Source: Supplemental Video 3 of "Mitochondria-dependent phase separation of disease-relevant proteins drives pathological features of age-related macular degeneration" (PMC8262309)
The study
The authors express human ApoE2, ApoE3 or ApoE4, variants of a cholesterol transporter, in primary pig RPE cultures. They test how each variant affects cholesterol handling, autophagy and mitochondria, with or without A2E, a lipofuscin pigment used as a stressor.

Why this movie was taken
It is one of eight movies of autophagosomes, covering mock-transfected, ApoE2, ApoE3 and ApoE4 cells, each with and without A2E. By its legend this one is mCherry-ApoE2 without A2E. Green is GFP-LC3, which labels autophagosomes; the mCherry channel is not evident in the two frames seen. Live spinning disk microscopy, single panel. The first frame is plain fluorescence; the last has computer-drawn spheres on detected spots and track lines coloured by time (violet early, red late). Whether the plain sequence is replayed with tracks, so that the clock restarts, is not known. Scale bar 7 µm; printed clock from 0 to about 5 min 58 s; frame interval not stated.

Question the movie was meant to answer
How many LC3-labelled autophagosomes are there in an ApoE2-expressing cell without A2E, and how do they move (track length, speed, displacement)?

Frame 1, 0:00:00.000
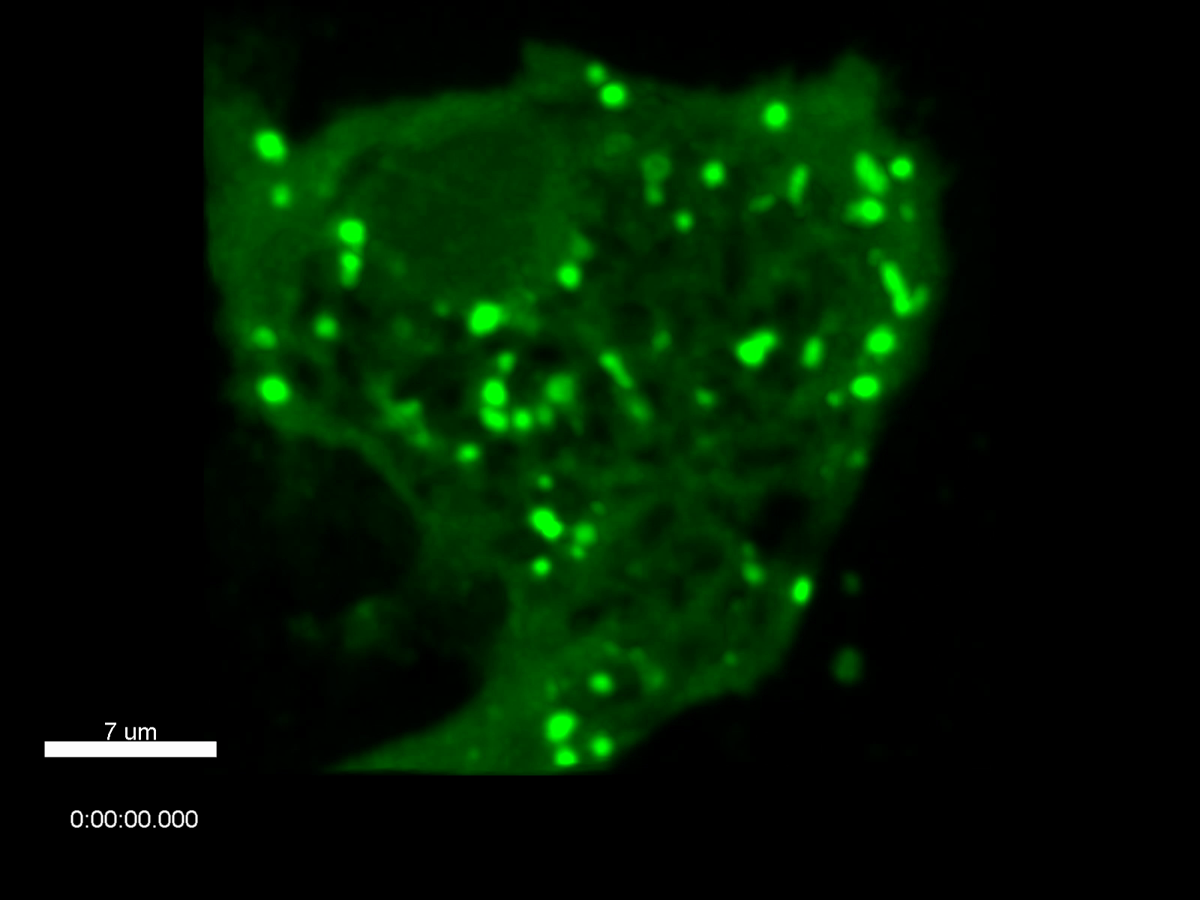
This is a pig retinal pigment epithelium cell, a long-lived cell that supports photoreceptors and must keep clearing its own damaged organelles and proteins. In autophagy, cytosolic LC3 is coupled to phosphatidylethanolamine on a growing membrane that seals around cargo. In other cells, dynein and kinesin carry the finished autophagosomes along microtubules until they fuse with lysosomes, whose acid quenches GFP. GFP-LC3 therefore reports mainly structures not yet acidified.

The experiment asks whether ApoE2, by altering cholesterol handling, affects autophagosome number and traffic. Without A2E, this cell gives the unstressed baseline.

The cell already holds roughly 50 LC3-positive puncta, the brightest about 1 µm across, above a diffuse pool of probably unconjugated GFP-LC3. They lie both at the margin and beside the nucleus, the smooth, dim oval they do not enter, with a cluster curving around a dark space just below it. Dark gaps elsewhere in the cytoplasm are probably organelles that exclude the probe. Most puncta are round; elongated ones may be touching neighbours, tubular membranes, or vesicles moving during exposure.

One frame cannot separate brisk formation from slow clearance, and overexpressed GFP-LC3 can also aggregate. Motion will show which puncta are being transported, but not flux itself.

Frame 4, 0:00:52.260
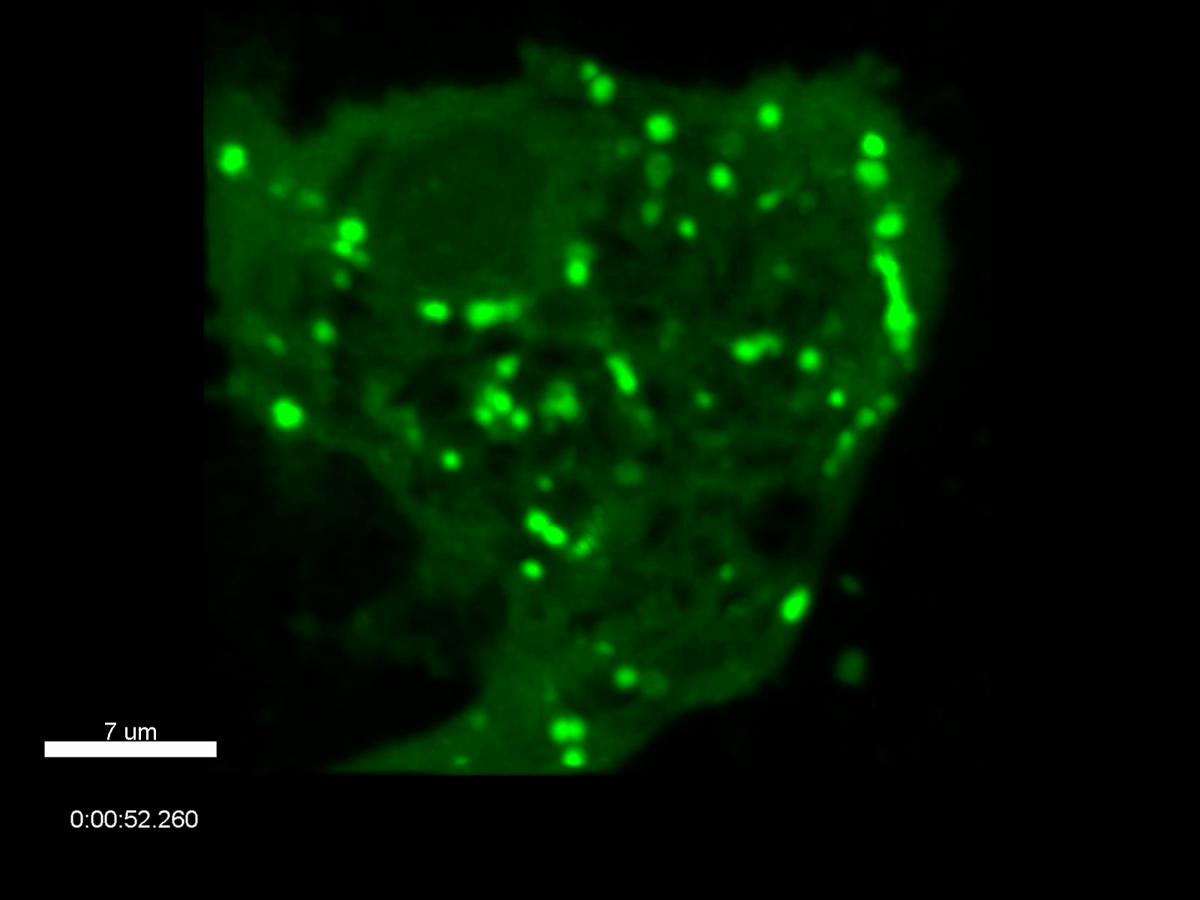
The cell keeps most of its autophagosomes nearly stationary while moving a few. Puncta around and below the nucleus mostly stay within about 1 µm over 52 s, perhaps held by crowded organelles or lacking engaged motors. In contrast, a punctum at the margin on the nuclear side stays put for 35 s, then shifts about 1.6 µm within 17 s. Such pause-and-run behaviour fits intermittent motor transport, though its net speed, about 0.1 µm/s, is only a lower bound.

Along the far margin, several puncta close up into a chain over 4 µm long, and smaller ones line up farther along the edge where a bright punctum was. Microtubules parallel to the edge probably align them; fusion is not shown.

One bright punctum appears near the upper margin within 17 s, too fast for typical autophagosome formation, so it probably entered the focal plane. An elongated one fades, through defocus or GFP quenching. Another rod keeps its shape in place, arguing against motion blur there.

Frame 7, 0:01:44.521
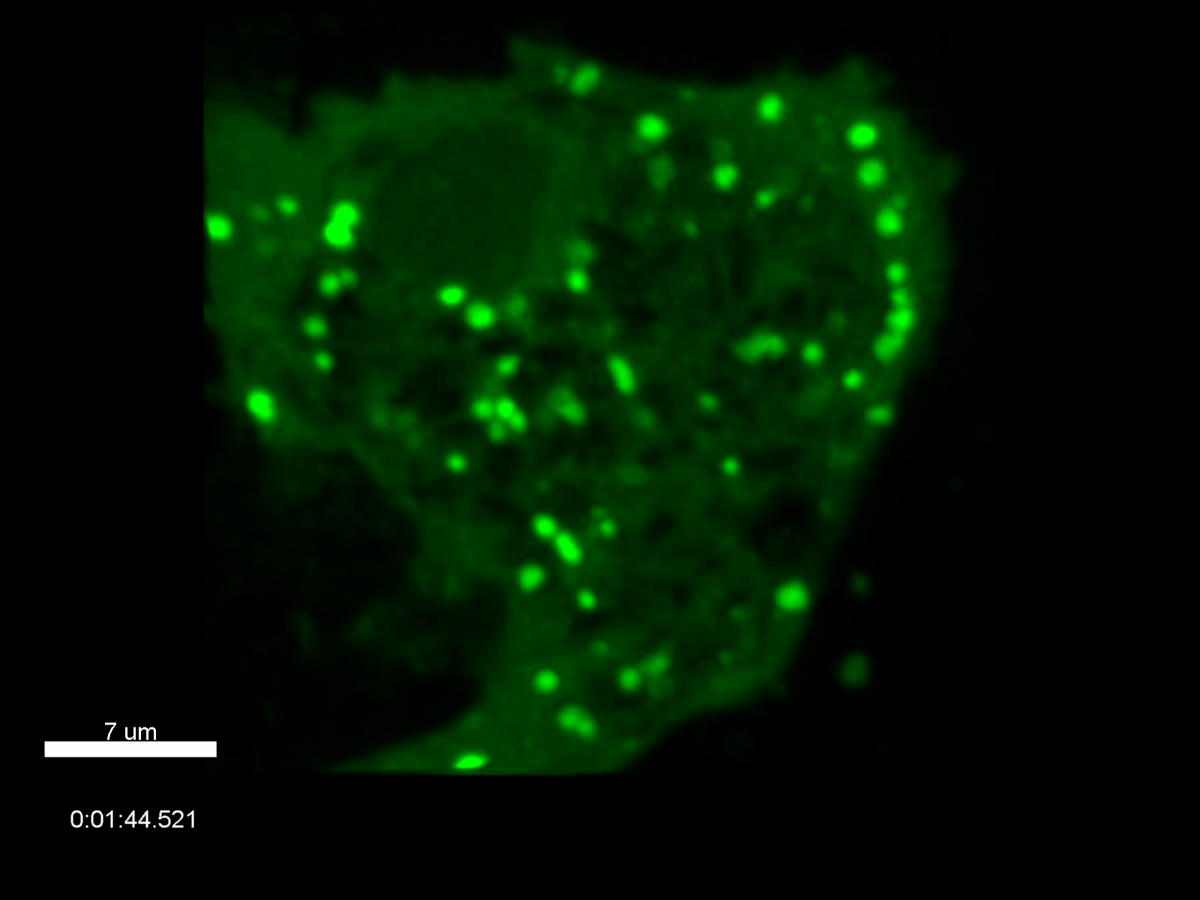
The cell keeps its autophagosomes at roughly the same number, around 50, while its mobile minority stops, runs and reverses. Near the nuclear-side margin, a bright punctum wanders less than 1 µm for 35 s, then moves about 2.5 µm in 17 s (at least 0.14 µm/s). Another drifts inward, then returns about 2 µm toward the edge. Such reversals probably reflect alternating dynein and kinesin activity, although movement of the margin itself could contribute.

The far-margin chain opens into separate puncta, so its members were aligned or touching rather than stably merged. Beside the nucleus, in contrast, a smaller punctum closes on a large one and stays against it, still as two lobes, which suggests contact or docking rather than completed fusion.

The perinuclear cluster stays put. One punctum below the nucleus dims and recovers within 35 s, which favours focal movement over acid quenching. A spot near the lower tip brightens steadily, through LC3 recruitment or entry into view.

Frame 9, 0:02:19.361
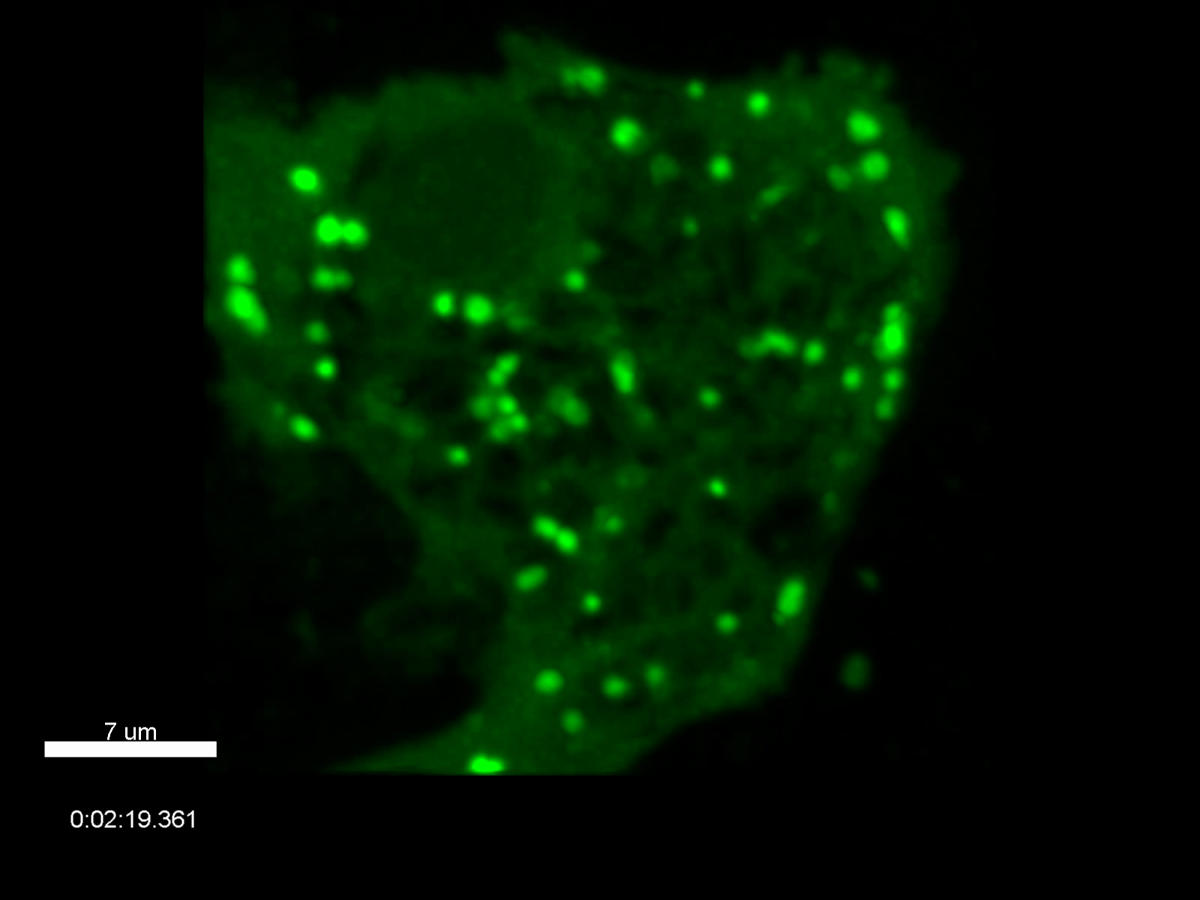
The cell moves its peripheral autophagosomes in short, separate steps while the perinuclear cluster stays put, so transport is clearest at the nuclear-side margin. There, a bright punctum covers about 2 µm along the edge in the first 17 s (at least 0.11 µm/s), then stops. Closer to the upper margin, another waits and then steps about 1 µm. Brief motor engagement between periods of tethering would explain these runs and pauses.

The two-lobed pair beside the nucleus turns by nearly a right angle yet stays in contact. Its lobes remain distinct, supporting adhesion or docking and arguing against fusion so far; two puncta confined to the same small space are also possible.

A bright elongated structure appears near the nuclear-side margin within 17 s, probably from outside the field or focal plane. Likewise, the new punctum near the lower margin cannot be called newly formed. The far-margin chain regroups again, supporting reversible alignment. Overall number changes little, which leaves turnover unresolved.

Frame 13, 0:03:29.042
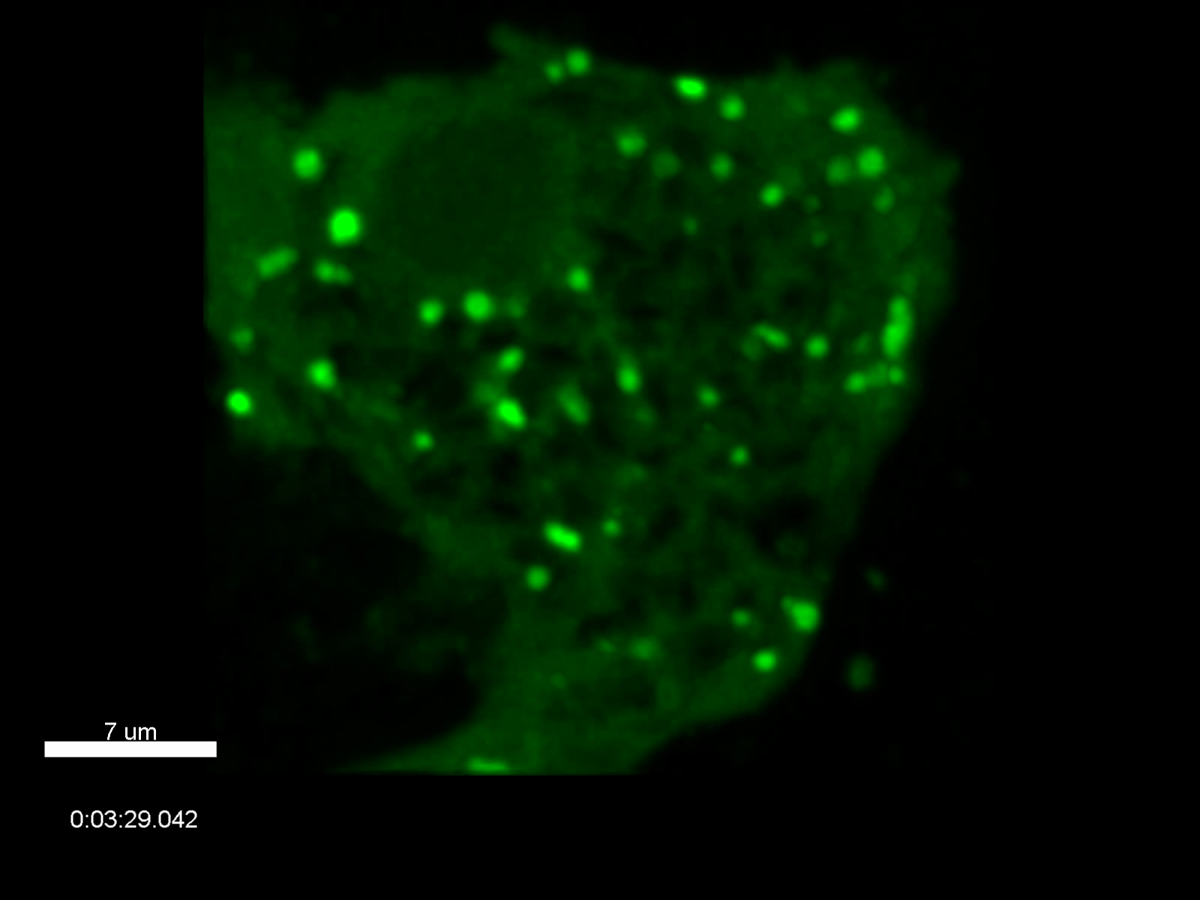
The cell's nuclear-side autophagosomes part, regroup and possibly merge. The two-lobed pair beside the nucleus first separates completely, rejoins, then rounds over the last 35 s into one bright body about 1.4 µm across. Its earlier contact was therefore reversible, which weakens the stable-docking reading. Fusion is now possible, with another autophagosome or with an endosome or lysosome carrying LC3, but one lobe sliding over the other would look the same. The neighbouring marginal cluster warns against overreading this: it compacts into one mass within 17 s, then spreads into lobes and leaves an elongated structure and a dim spot.

In the lower cytoplasm, two puncta draw together, then they and several neighbours fade, mostly after 2:54. Acid quenching or LC3 loss after lysosomal fusion could contribute, but such grouped fading favours movement out of focus. A bright punctum appears nearby at the margin and stays. Visible number falls slightly, to the upper 40s, while the perinuclear cluster remains largely anchored.

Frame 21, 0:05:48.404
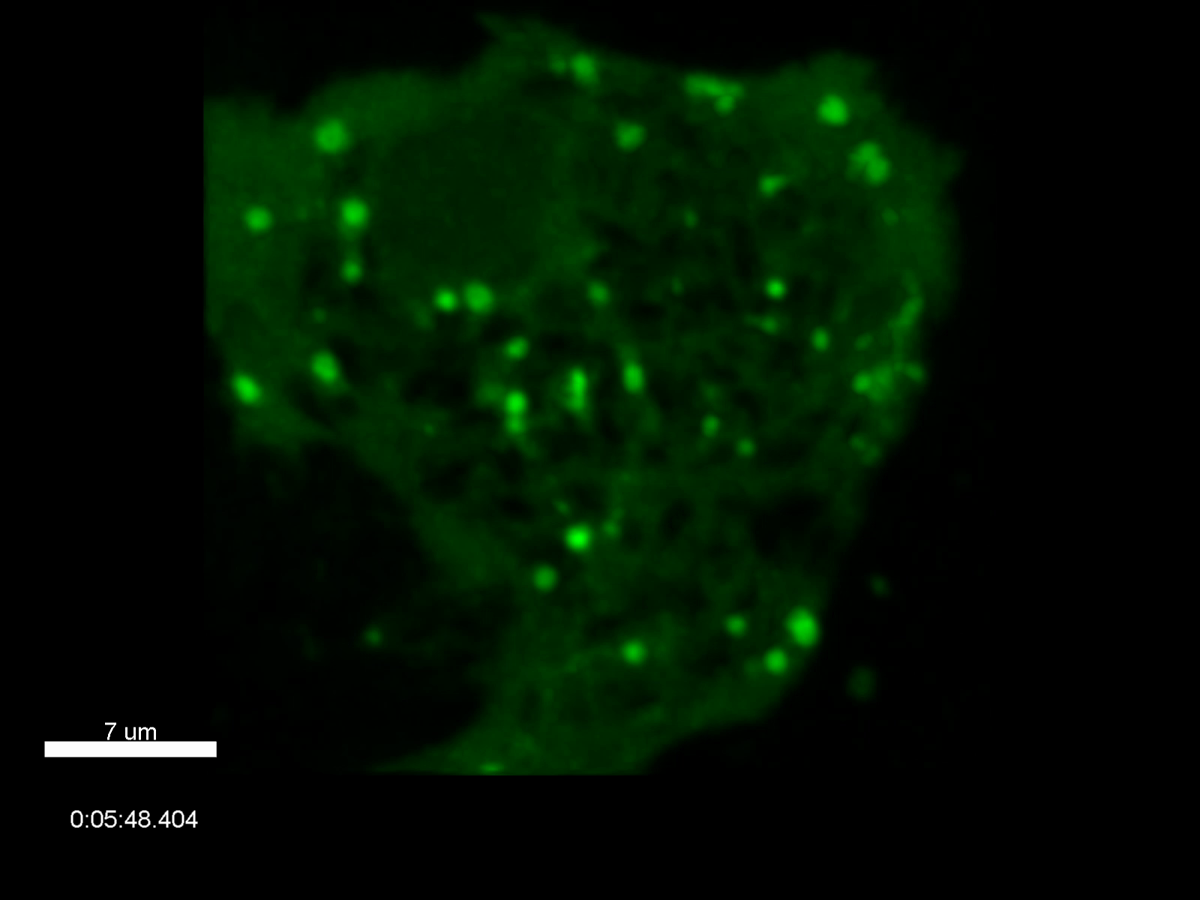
The cell keeps most of its autophagosomes touching and parting, but one pair now looks as if it may have fused. In the lower cytoplasm, two puncta that had lain end to end shorten into one body by 3:46 and stay single, ever rounder, to 5:48. Their summed signal falls only modestly, so the second was not simply lost; fusion or one stacked over the other would both explain this.

The rounded body beside the nucleus, in contrast, shows two lobes again within 17 s, rounds by 4:38, elongates by 4:56 and ends as one dimmer punctum. Its earlier rounding was therefore probably overlap. At the upper margin, one punctum elongates by 5:13 until it meets its neighbour, which stays distinct; a membrane tubule or several small vesicles would look alike. A short line near the upper far corner assembles by 4:56, then compacts, while the far-margin chain fades into faint strands.

Visible number falls to roughly 40 and many puncta dim. The diffuse LC3 pool dims too, smoothly in cytoplasm and nucleus alike, by about a third since 0:00. That fits GFP bleaching and would hide weak puncta, so faster clearance is not established.

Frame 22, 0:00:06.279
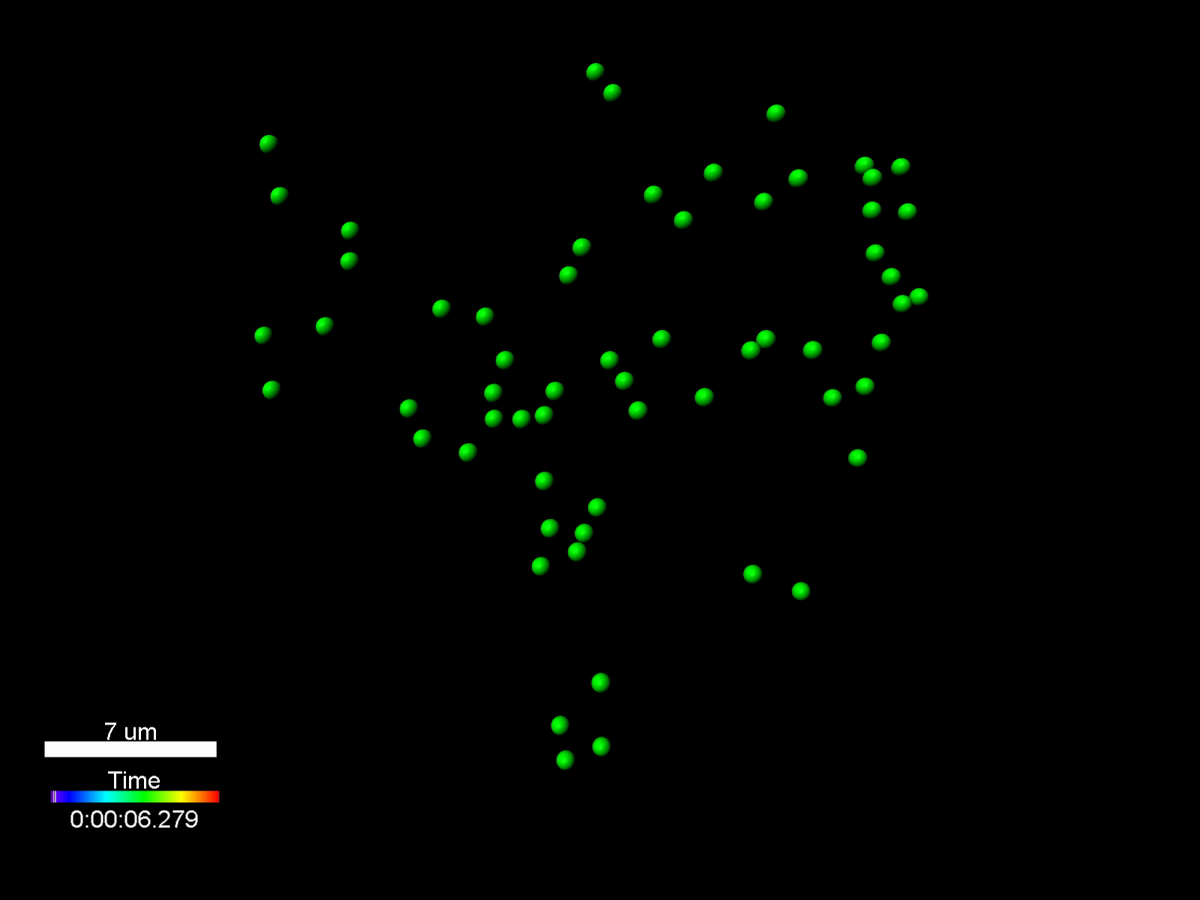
The cell does not lose its cytoplasm or rearrange its autophagosomes here. The clock has restarted, so this is most likely the same early state redrawn as detected LC3 spots, not biology after 5:48. About 60 spots are marked, leaving the nucleus empty, curving below it and lining the far margin. My eye count of about 50 was probably low, since detection can include faint puncta or split touching ones. The late count of 40 should therefore not be compared with 60 as a measure of clearance.

The restart supports anchoring beside the nucleus. If their identity holds, the two neighbours just below it sit 1.8 µm apart here and 1.3 µm apart at 5:48, each having shifted less than about 1 µm net. Their membranes are probably tethered or crowded rather than driven by motors.

The uniform spheres carry no information on vesicle size or LC3 content, and no tracks are drawn yet.

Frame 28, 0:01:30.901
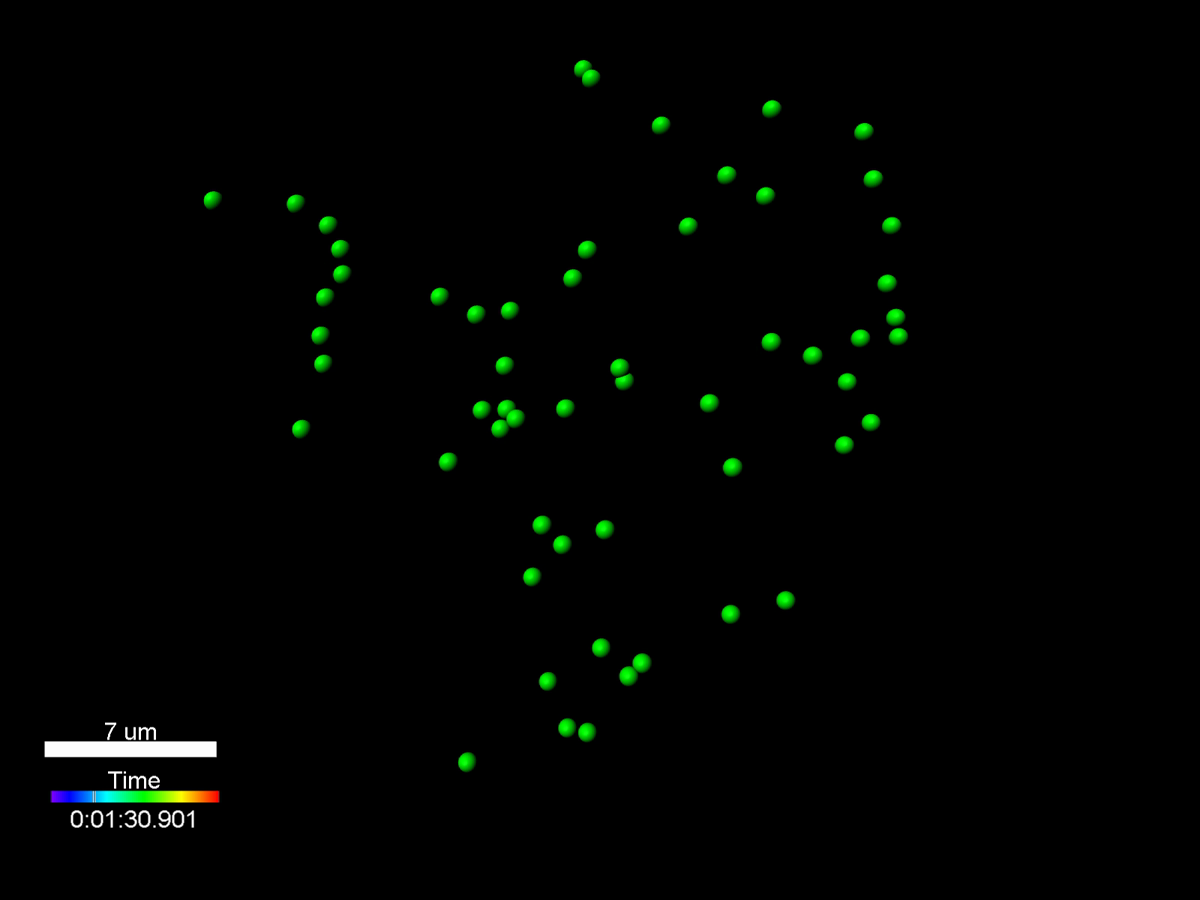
The cell is redistributing its autophagosomes without clearly changing their number. About 57 are detected at 1:31, against 61 at 0:06, as losses from the upper far corner are largely offset by spots added near the lower tip. Several arrive between successive frames, which favours focal movement or detection over new formation.

The replay repeats the marginal step of about 1.5 µm before 0:49 and the punctum appearing near the upper margin, confirming that this is the earlier sequence.

Mobility remains local. Just below the nucleus, two neighbours and the punctum beneath them stay within about 0.5 µm, supporting tethering or crowding. Between nucleus and nearby margin, scattered puncta form a curved row over 6 µm long, probably along microtubules or confined by the nucleus. The far-margin chain tightens by 1:17, then loosens.

Beyond the perinuclear cluster, a close pair reads as one spot at 0:49 and 1:03, then two again, so a lost spot need not mean fusion or clearance.

